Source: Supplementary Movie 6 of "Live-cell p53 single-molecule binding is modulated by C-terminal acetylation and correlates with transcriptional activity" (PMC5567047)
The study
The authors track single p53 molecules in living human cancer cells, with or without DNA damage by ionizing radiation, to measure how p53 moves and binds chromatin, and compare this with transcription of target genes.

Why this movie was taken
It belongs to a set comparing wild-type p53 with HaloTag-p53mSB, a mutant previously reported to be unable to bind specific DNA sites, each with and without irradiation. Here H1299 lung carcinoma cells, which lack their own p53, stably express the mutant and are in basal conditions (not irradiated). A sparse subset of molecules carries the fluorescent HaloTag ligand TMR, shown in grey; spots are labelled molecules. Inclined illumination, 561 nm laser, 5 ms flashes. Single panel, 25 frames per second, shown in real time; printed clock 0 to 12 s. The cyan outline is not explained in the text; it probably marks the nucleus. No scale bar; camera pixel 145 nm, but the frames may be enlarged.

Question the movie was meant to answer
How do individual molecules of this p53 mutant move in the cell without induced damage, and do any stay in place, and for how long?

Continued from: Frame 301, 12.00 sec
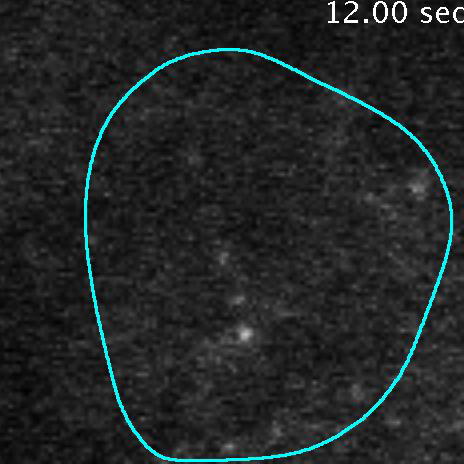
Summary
P53 searches the nucleus by diffusing and briefly testing chromatin. In the published p53-mSB mutant, seven residues that make specific DNA contacts are changed to alanine, and a smaller share of molecules binds than in wild type (PMC10575952). What should remain is diffusion, short nonspecific contacts and partner binding. In this unirradiated cell, most visible molecules change place from one 40 ms frame to the next or blur into haze. Others pause for tenths of a second: near the centre at 0.80 to 0.96 s, left-central for about 0.6 s from 1.12 s, lower-central to 4.64 s for nearly a second, and right of the lower centre at 6.88 to 7.52 s. Molecules meeting near 2.3 and 3.0 s do not form lasting pairs.

The longest occupancy is a site inside the lower-right outline, present in nearly every frame from 0 to 8.28 s and lost within one frame. Two neighbours at the outline last 2.76 and 1.72 s. A dim site near the bottom is held from 7.24 s to the end at 12.00 s. Molecules avoid two rounded areas, probably nucleoli, but one jiggles within a small patch of the upper area from 7.96 to 11.04 s. The nuclear signal above background roughly halves, probably by bleaching.

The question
Most mutant molecules move or leave focus within a few frames. A minority stay within 1 to 2% of the nuclear width, usually for 0.1 to 0.7 s; only about a tenth of compact spots belong to holds of 0.4 s or more. Rare sites last for seconds, notably 8.28 s at the lower right and at least 4.8 s near the bottom. In other work on p53, short residence of about 0.3 s was read as slow diffusion or transient contact and 3.5 s as target binding (PMC7037437); the mutant's short pauses fit the first class. The matched single-cell movies give a similar tenth for irradiated mutant and unirradiated wild type, but over a third for irradiated wild type, as expected if damage promotes binding that needs specific contacts. That is one cell per condition. Swaps and bleaching still limit residence times, and immobility does not prove DNA binding.

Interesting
First, six of the seven sites held for about 0.8 s or longer lie within 8% of the nuclear width of the outline, an edge band that covers about 29% of the nucleus. Mutant p53 could be held on peripheral chromatin, the lamina or pores, or the signal could be stuck dye; two lie on or just outside the outline, so cytoplasmic attachment is possible too. I am confident of the persistence, not of its cause. Lamin or pore markers plus dye-only controls would test this.

Second, one molecule right of centre moves about 4% of the nuclear width per frame but never leaves a patch about a tenth of the width across for about 3.1 s, in an area other molecules avoid. Its displacement stops growing after about 80 ms, which indicates confinement rather than binding. It may be trapped in a nucleolus or nuclear body. I am confident of the confinement, not of the structure; a nucleolar marker would test it.

Third, some molecules creep by 1 to 4% of the nuclear width per 40 ms, as from 1.52 s, between fast diffusion and arrest. Repeated weak DNA contacts or crowding could slow them. My confidence is moderate, because swaps remain possible. A C-terminal tail mutant and a freely diffusing HaloTag would separate these explanations.

